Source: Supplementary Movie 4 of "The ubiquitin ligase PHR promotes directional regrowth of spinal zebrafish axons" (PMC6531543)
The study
The authors cut the Mauthner axon, a large axon of the spinal cord, with a laser in living, anaesthetised zebrafish larvae, follow its regrowth, and test which genes affect it. One of these is phr (mycbp2), which encodes a ubiquitin ligase.

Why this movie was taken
It shows the cytoskeleton at the growing end of a cut axon in a phr mutant; a companion movie shows a non-mutant sibling. The larvae carry Tg(hspGFF62a) and Tg(UAS:lifeact-GFP-v2a-EB3-RFP). Green is lifeact-GFP, which labels F-actin; red is EB3-RFP, used to label microtubules. For this experiment axons were cut in 5-day-old larvae and imaged by spinning disc confocal microscopy between 12 and 15 hours after the cut. Single panel, 20 frames; the printed clock runs from 0.0 to 9.5 min, about 0.5 min per frame. No scale bar is visible in the frames seen, and orientation is not stated. The paper does not identify the separate lower red line.

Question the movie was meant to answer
What do the shape and the F-actin and microtubule organisation of the growth cone look like over time in a regrowing phr-mutant axon?

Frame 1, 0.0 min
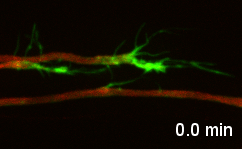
The tip of the cut Mauthner axon is in a growing state 12 to 15 hours after the laser cut, carrying an actin-rich growth cone on a microtubule-filled shaft. In growth cones generally, F-actin polymerises at the front to push out exploratory filopodia, while microtubules advance from behind and consolidate the route that is kept. Here the two overlap closely: EB3-RFP drops where the thick shaft ends, but a narrower EB3 core runs on through the lifeact-dense body almost to its blunt front. The long, partly branched filopodia reaching ahead and to the side carry little or none, even where their lifeact matches that of the cone's thinner parts, so the core is not just lifeact spilling into the EB3 channel. EB3 is continuous rather than in discrete comets, so it shows where microtubules probably lie, or EB3-carrying cytoplasm, not individual growing ends.

Growth is not confined to one tip. A thinner process splits from the shaft and ends in its own F-actin swelling with an EB3 core and a fine forward extension; it may be a branch of the same axon. Filopodia also sprout from the shaft farther back. The separate, unidentified neurite, possibly another axon, is continuous across the field and bears an actin-rich protrusion that already appears to meet a filopodium from the cone's rear, although overlap at different depths could look the same.

This larva lacks normal phr. In other systems, PHR ligases restrain DLK signalling and affect microtubule organisation in growth cones (PMC4806438). A non-mutant sibling filmed the same way also has two processes tipped by growth cones, so a second tip is not in itself a sign of phr loss.

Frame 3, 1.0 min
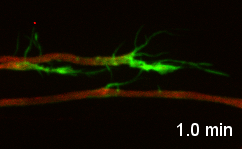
The growth cone pushes its actin-rich body forward while the filopodia ahead of it do not lengthen. Over one minute the dense lifeact-GFP front advances and changes from a ragged, blunt edge to a tapered lobe pointing along the leading filopodia, whose farthest tips draw back slightly. New actin assembly at the front, probably with cytoplasm flowing in, may be filling a path the filopodia had already explored. The thick shaft end stays where it was, but the narrow EB3-RFP core inside the cone lengthens with the front and stops just short of the new taper's tip. Microtubules, or cytoplasm carrying EB3, therefore probably follow the actin within half a minute rather than waiting in the shaft.

The actin swelling on the thinner process also stretches slightly forward together with its EB3, while most side filopodia keep their positions, suggesting they are relatively stable on this timescale. The line between the cone's rear filopodium and the protrusion from the neighbouring neurite is still unbroken.

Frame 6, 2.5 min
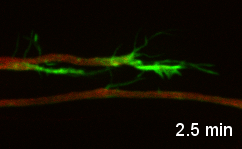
The growth cone now spreads sideways instead of advancing much. A single point pushes out from the flank facing the neighbouring neurite by 1.5 min. It then lengthens and is joined by others, until a thin, lifeact-labelled veil with several spikes projects from that side. This is probably fresh branched-actin assembly between short bundles, the usual way growth cones make veils. The rest of the F-actin draws into a dense, straight band along the axis, either bundling or a tilt of the sheet. The longest leading filopodium keeps shortening, so the cone is swapping long-range probes for broad local exploration. The EB3-RFP core straightens with the axial band and runs along it almost to the front, but the new spikes and veil carry hardly any, so the flank is an actin probe without visible microtubule support.

On the thinner process, F-actin extends forward along its fine leading filament and EB3 lengthens with it, a second site of growth. The cone's rear filopodium still runs onto the neighbour's protrusion, whose own tip now sticks out past the meeting point. That fits two separate processes touching or crossing rather than one continuous thread.

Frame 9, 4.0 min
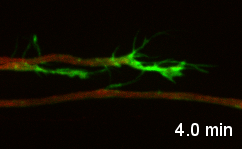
The growth cone consolidates its sideways probe. The separate flank spikes are joined by a continuous lifeact-labelled veil by 3.0 to 3.5 min, probably as branched actin fills the gaps between them, and the veil then draws out toward the neighbouring neurite as one main point. Meanwhile the lower leading filopodium shortens, so the tip is remodelling more than advancing.

The dense axial F-actin band loosens within this lobe. Between 3.0 and 4.0 min the distal EB3-RFP core strengthens and broadens into the base of the veil, while its main strand still points to the cone's front and remains continuous with the shaft through a now fainter neck. Microtubules, or cytoplasm carrying EB3, may therefore be entering the base of the side probe. The veil's outer part carries little EB3, so any support for a turn stops at its base.

The thinner process swells into a blunter, club-like end, and its EB3 core now reaches into that end, so it too is probably gaining microtubules.

The cone's rear filopodium and the neighbour's protrusion still form one unbroken line; adhesion is unproven.

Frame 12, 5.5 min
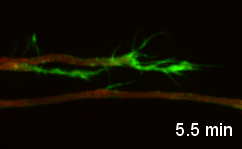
The growth cone gives up its sideways veil and turns back to forward growth. The sheet facing the neighbouring neurite collapses by 4.5 to 5.0 min, leaving a thin filopodium that lengthens slightly. Meanwhile F-actin concentrates in a dense lobe on the shaft's axis, and its front advances along a fine leading filopodium whose tip barely moves. Branched actin in the veil was probably disassembled or pulled back while assembly was favoured at the front, so the side probe was exploratory rather than a committed turn.

EB3-RFP follows the same choice. The core leaves the base of the veil and lines up along the advancing lobe, keeping pace with its front, while the filopodium left behind carries little or none. Microtubules therefore probably went with the axial path. Behind the lobe, EB3 and F-actin both thin in the neck, as expected if its contents are drawn into a longer, narrower strand.

The line between the cone's rear filopodium and the neighbour's protrusion thins, then opens into a gap by 5.5 min, leaving a stub on the cone. Any contact was transient, lasting at least the first 5 min.

On the thinner process, lifeact strengthens along the forward filament and EB3 persists in the swelling at its end, while the stretch behind it dims in both.

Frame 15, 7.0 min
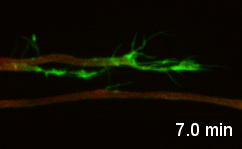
The growth cone keeps advancing along the shaft's axis while the region behind its front narrows. The dense lifeact-GFP lobe moves forward step by step, and by 6.5 to 7.0 min it fans out into a thin veil on the flank away from the neighbouring neurite, probably new branched actin. EB3-RFP runs along the lobe's axial edge nearly to its front, with a faint haze in the base of the fan. Behind the lobe, the neck loses F-actin and becomes a smoother, thinner strand. EB3 stays clear in its rear part next to the shaft, but the middle stretch falls close to background. Microtubules there may be few, or the strand too thin to give signal; dimming of EB3 throughout the field, probably bleaching, makes a true break impossible to prove.

At the rear of the cone, EB3 begins to push as a short prong into the common base of the long-lived branched filopodia, clearest at 7.0 min. This could be an early step from filopodia toward a branch.

The filopodium left by the collapsed side veil persists without growing a new sheet, which supports an abandoned turn.

On the thinner process, F-actin and EB3 both gather into two clumps with a dim stretch between them, and its tip gains little ground: local redistribution rather than extension.

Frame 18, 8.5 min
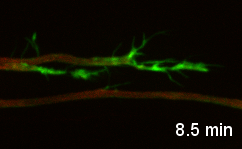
The growth cone keeps advancing along the axis while the neck behind it rebuilds actin instead of maturing into shaft. The front lobe lengthens along the leading filopodium, whose tip stays nearly in place, and its fanned flank veil narrows. New assembly therefore probably extends the front along an existing probe while the side sheet is withdrawn or folded in. The EB3-RFP core lengthens with the lobe and reaches its front, so microtubules, or cytoplasm carrying EB3, keep up with this advance.

In the neck, lifeact-GFP gathers into a dense clump from 7.5 min, and by 8.0 min an actin bridge joins it to the parallel strand alongside. This could be local branched assembly or actin drawn in by contraction. EB3 strengthens in the rear neck as bright patches, one of them nearer the shaft than the actin clump. A weak stretch still separates it from the lobe's core, so the two may be joined by few microtubules or by none that can be seen.

The EB3 prong at the base of the rear branched filopodia thickens as F-actin brightens there too.

A second side filopodium becomes clearer beneath the lobe, while the older one persists and bends, still without a veil.

On the thinner process, the two F-actin clumps separate further, each keeping EB3, and the distal one becomes more diffuse without tip advance. A dim link may remain, so this does not show severing.

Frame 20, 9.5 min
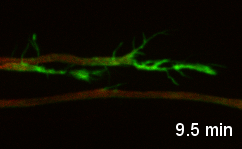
The growth cone continues to advance, but its front now bends slightly toward the neighbouring neurite instead of following the leading filopodium. The broad lobe becomes a smooth, narrow F-actin band as its flank veil disappears, and its tip moves forward in both half-minute steps. Actin assembly is probably focused at the tip while the sheet is withdrawn or folded in. The filopodium therefore no longer looks like a fixed track for the front. EB3-RFP forms a thin continuous line along the whole band and bends with it nearly to the tip, so microtubules probably take the new heading almost as soon as the actin does.

Behind the lobe, the neck's dense clump spreads into a more even band, its bridge persists as an open mesh, and only a thin actin link joins it to the lobe. EB3 is clear in the rear neck and in the lobe but nearly absent at this link, the weakest point of the advancing axon.

F-actin fades at the base of the cone's rear branched filopodia while the EB3 prong there remains, as if microtubules were holding ground the actin had opened. F-actin strengthens in another filopodium farther back. The thinner process gains no ground and its forward filament dims, although both of its clumps keep EB3. In the non-mutant sibling, EB3 also enters the advancing cone and is patchy along a second process, so neither feature alone can be put down to phr loss.

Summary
The regrowing Mauthner axon advances by extending an F-actin-rich growth cone with a narrow EB3-RFP core, while the thick shaft behind it barely moves. Filopodia probe the surroundings, veils fill in between some of them, and the cone keeps or abandons each direction. At 0.0 min the cone is a ragged actin mass with long leading filopodia. By 1.0 min its front has moved into the space they had explored, while their tips draw back. From 1.5 to 4.0 min the cone spreads a spiked veil toward the neighbouring neurite, and EB3 broadens into its base; the veil is dismantled by 5.0 min, leaving a filopodium, and EB3 realigns with the axis. An apparent link between a rear filopodium and the neighbour, present from the start, opens by 5.5 min. The front then advances along the axis, fans out on the opposite flank by 7.0 min, and narrows to a smooth band bending slightly toward the neighbour by 9.5 min. The neck behind thins, then rebuilds actin as an open mesh, with a stretch almost empty of EB3 just behind the lobe. The thinner process extends until about 5.5 min, after which its F-actin and EB3 separate into two clumps without clear further advance.

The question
This movie largely answers the question. The growth cone is elongated, branched and continually remodelled: ragged with long filopodia (0.0), spiked veil (2.5), axial lobe (5.5), fan (7.0) and narrow band (9.5), while the front keeps a net forward course. EB3-RFP fills the shaft and continues as a thin core to within a short distance of the F-actin front in every frame; filopodia and the outer veils carry little or none. EB3 shows no separable comets and its signal in axon and neighbour falls by about half, probably by bleaching, so it cannot count microtubules or separate them fully from EB3-carrying cytoplasm. The non-mutant sibling movie also shows an advancing cone with EB3 inside and a second cone-tipped process. Its main cone is more compact, without the mutant's large set of long branched side filopodia. One axon of each kind cannot show what phr loss causes; that needs more larvae.

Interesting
1. The EB3 core and the F-actin front advance together, so the distance from the end of the thick shaft to the front more than doubles while the shaft stays still. The axon may grow by drawing out a thin microtubule-containing strand that thickens into shaft later. The joint advance is clear; whether the weak EB3 stretch in the neck is a real gap is not. A brighter microtubule-lattice marker over hours would test this.

2. Filopodia differ in lifetime: the branched set at the cone's rear lasts the whole movie while the front remodels within minutes, and from about 6.5 min EB3 pushes into its base. Microtubule entry may be turning it into a branch. The persistence and the EB3 prong are clear; the fate is a guess. Longer tracking with a microtubule marker could test it.

3. The thinner process carries its own growth site, which splits into two clumps as the main tip advances. It could be a branch competing for cytoskeletal supplies, though the timing may be coincidence and its origin is unproven. Single-cell labelling, then laser removal of one tip, would show whether the other speeds up.

